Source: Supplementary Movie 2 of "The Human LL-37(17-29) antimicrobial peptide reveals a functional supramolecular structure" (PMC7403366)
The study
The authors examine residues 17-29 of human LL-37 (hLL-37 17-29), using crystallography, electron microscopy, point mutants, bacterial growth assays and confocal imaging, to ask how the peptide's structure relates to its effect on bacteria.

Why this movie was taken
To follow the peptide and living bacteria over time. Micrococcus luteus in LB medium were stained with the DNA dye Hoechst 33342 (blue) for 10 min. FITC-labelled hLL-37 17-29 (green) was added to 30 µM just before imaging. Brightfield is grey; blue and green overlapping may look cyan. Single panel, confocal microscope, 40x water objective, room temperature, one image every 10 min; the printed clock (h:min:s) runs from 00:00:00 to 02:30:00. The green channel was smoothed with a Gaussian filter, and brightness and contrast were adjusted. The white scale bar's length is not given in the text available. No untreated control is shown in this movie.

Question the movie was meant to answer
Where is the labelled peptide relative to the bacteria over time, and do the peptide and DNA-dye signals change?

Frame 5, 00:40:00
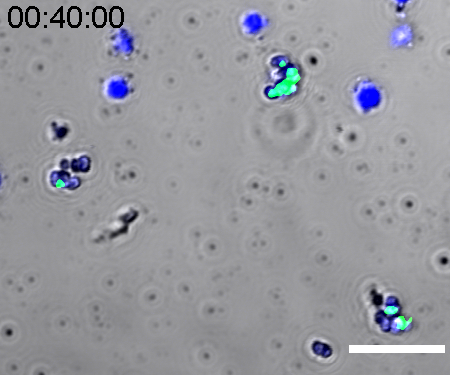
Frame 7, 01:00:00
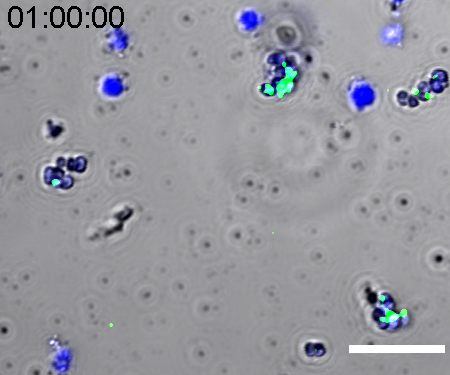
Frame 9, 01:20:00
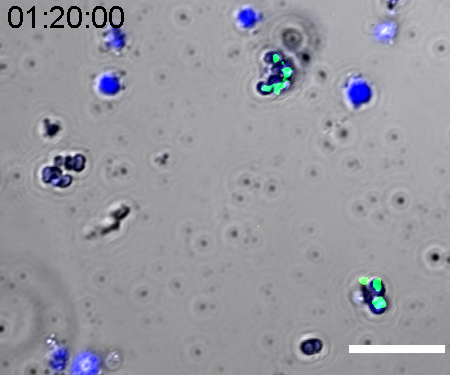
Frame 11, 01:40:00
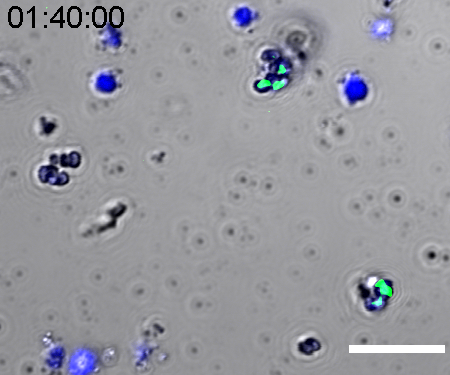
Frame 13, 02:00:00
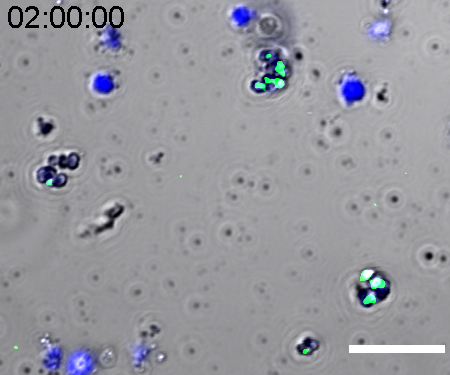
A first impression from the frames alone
Two kinds of bacterial group share the medium: loose, Hoechst-dim groups that often carry peptide, and compact, Hoechst-bright groups that never visibly do. Seen: after the early dimming, FITC-peptide appears only on weakly stained groups with resolved cells. The compact bright groups stay peptide-free for up to two hours, and the two states hardly intergrade. The right-edge chain arrived already dim and labelled, so not all of the difference developed in this field. Against a simple rule: strong Hoechst and peptide overlapped in the upper cluster at the first image, and the lower pair is dim with little peptide. Inference: susceptible and refractory subpopulations, shielding inside multilayer packets, or depletion of free peptide onto the first cells. The main alternative is optical, because the bright groups are unresolved, may lie at another height, and their Hoechst is saturated.

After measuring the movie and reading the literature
Bright-stained bodies stay peptide-free; paper says so
In one film of bacteria treated with a green-tagged antimicrobial peptide, none of nine brighter-blue bodies ever shows green while four clusters of recognisable cells show large green patches; the authors already describe this link, and whether the bright bodies are intact bacteria, debris or out-of-focus packets cannot be told.

What cannot be settled comes first: there is no untreated time-lapse, raw channel, z-stack, viability dye or second field, so cause and identity are untested and every count comes from one field.

In the displayed pixels, peptide and brightness separate as the first reader said. None of nine compact, Hoechst-bright objects shows green in any frame, while all four groups of clearly resolved cocci carry large green patches. Small dim bodies carry little or none, so dimness alone does not predict peptide. The authors already state the association: cells without peptide 'maintained a strong Hoechst blue signal'.

Measurement narrows the rest. The classes intergrade: at the end the dimmest compact object (47) lies below the brightest resolved cluster (50), and resolved clusters began bright. The bright objects do not simply hold their stain: seven of eight tracked keep 56-82% and one is constant, against 55-76% for dim groups, with loss underestimated where pixels saturate. The nearly peptide-free pair also faded, 69 to 38. Bleaching or dye efflux therefore remain possible beside rupture.

What are the bright bodies? In the red plane, which carries brightfield, cocci are resolved by eye in none of the nine: three are black bodies, four granular masses and two have hollow Hoechst rings. Somewhat similar bodies occur in the fixed sample with active peptide, though some dark bodies occur with inactive mutants too. I favour damaged or DNA-rich material, but only at about 40%. A direct check went partly against it: edge strength in seven of nine bright objects is below that of every dim object, and they are not darker. Softer edges would equally come from intact packets at another height (about 30%). Electron micrographs also show intact dense tetrads with an active mutant. The shared 1 um pinhole means the Hoechst section passes through these bodies, yet surface peptide outside it could be missed, and green below a cut-off is displayed as zero.

I withdrew one example: the small left body halved its Hoechst in ten minutes without peptide, but it also moved.

The nearest other paper opened found peptide-loaded and peptide-free E. coli below the MIC; here the dose exceeds the MIC and growth was not followed. The only other movie is a structure animation. This is the paper's own statement, with a caution that the bright, peptide-free objects are not shown to be surviving bacteria.

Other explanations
1. Optics/display (about 30%): intact packets at another height, with green below cut-off and Hoechst saturated. For: softer edges in 7 of 9, hollow rings TR and LL2, hard green cut-off. Against: a 1 um pinhole for both channels, so bright Hoechst implies the section passes through the body; R and UL2 edges (38.7, 39.2) overlap the dim group. Surface peptide outside the section could be missed.
2. Authors' reading (about 20%): peptide-free cells stay intact, peptide-bound ones rupture and lose DNA. For: upper p75 153 to 75 and left 119 to 76 in 40 min. Against: pair fades 69 to 38 with little or no peptide; 7 of 8 tracked compact objects fade at overlapping rates; no untreated time-lapse to exclude bleaching or dye efflux.
3. Susceptible/refractory subpopulations, packet shielding or peptide depletion (about 10%). For: LL37 depletion is documented in E. coli. Against: packets unresolved; small isolated bodies also lack large patches; 30 uM exceeds the 22 uM MIC, while the E. coli mixture occurs below MIC.
4. More prior light exposure of the dim groups: rejected as sole cause, since pair and chain were dim at first imaging.

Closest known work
PMC7403366 (source, opened): same peptide/Hoechst inverse association in words; lacks counts, morphology and exceptions.
PMC6298785 (opened, passages), nearest other paper: tagged LL37 gives peptide-loaded non-growing and peptide-free growing E. coli below MIC. Same: two peptide states in one population. Differs: species, full LL-37, dose, growth tracked, no Hoechst or packing.
PMC3486885 (opened, passages): Hoechst-stained E. coli with labelled ECP; protein concentrates at aggregation zones, the opposite link between clumping and label.
PMC12467774, PMC6338858, PMC3572637: abstracts only; community resistance, LL-37 rigidifying DNA, extracellular DNA as AMP sink.
PMC5307948 (paper's cited support; opened, search words gave no match; not verified).
Left as new: only the caveats - 0 of 9 resolved as cocci, overlapping fading.

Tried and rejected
My earlier claims that the black bodies are sharp-edged and that misfocus is unlikely: narrowed, 7 of 9 bright objects are softer than all dim ones. Brightfield darkness as a mark of the bright class: rejected. Small left body as clean proof of peptide-free dimming: withdrawn, it moved. Hidden sub-threshold green: not recoverable. Bright bodies resisting Hoechst loss: not supported, 7 of 8 fade. Splice or jump: drift is smooth. Repetition: not possible.

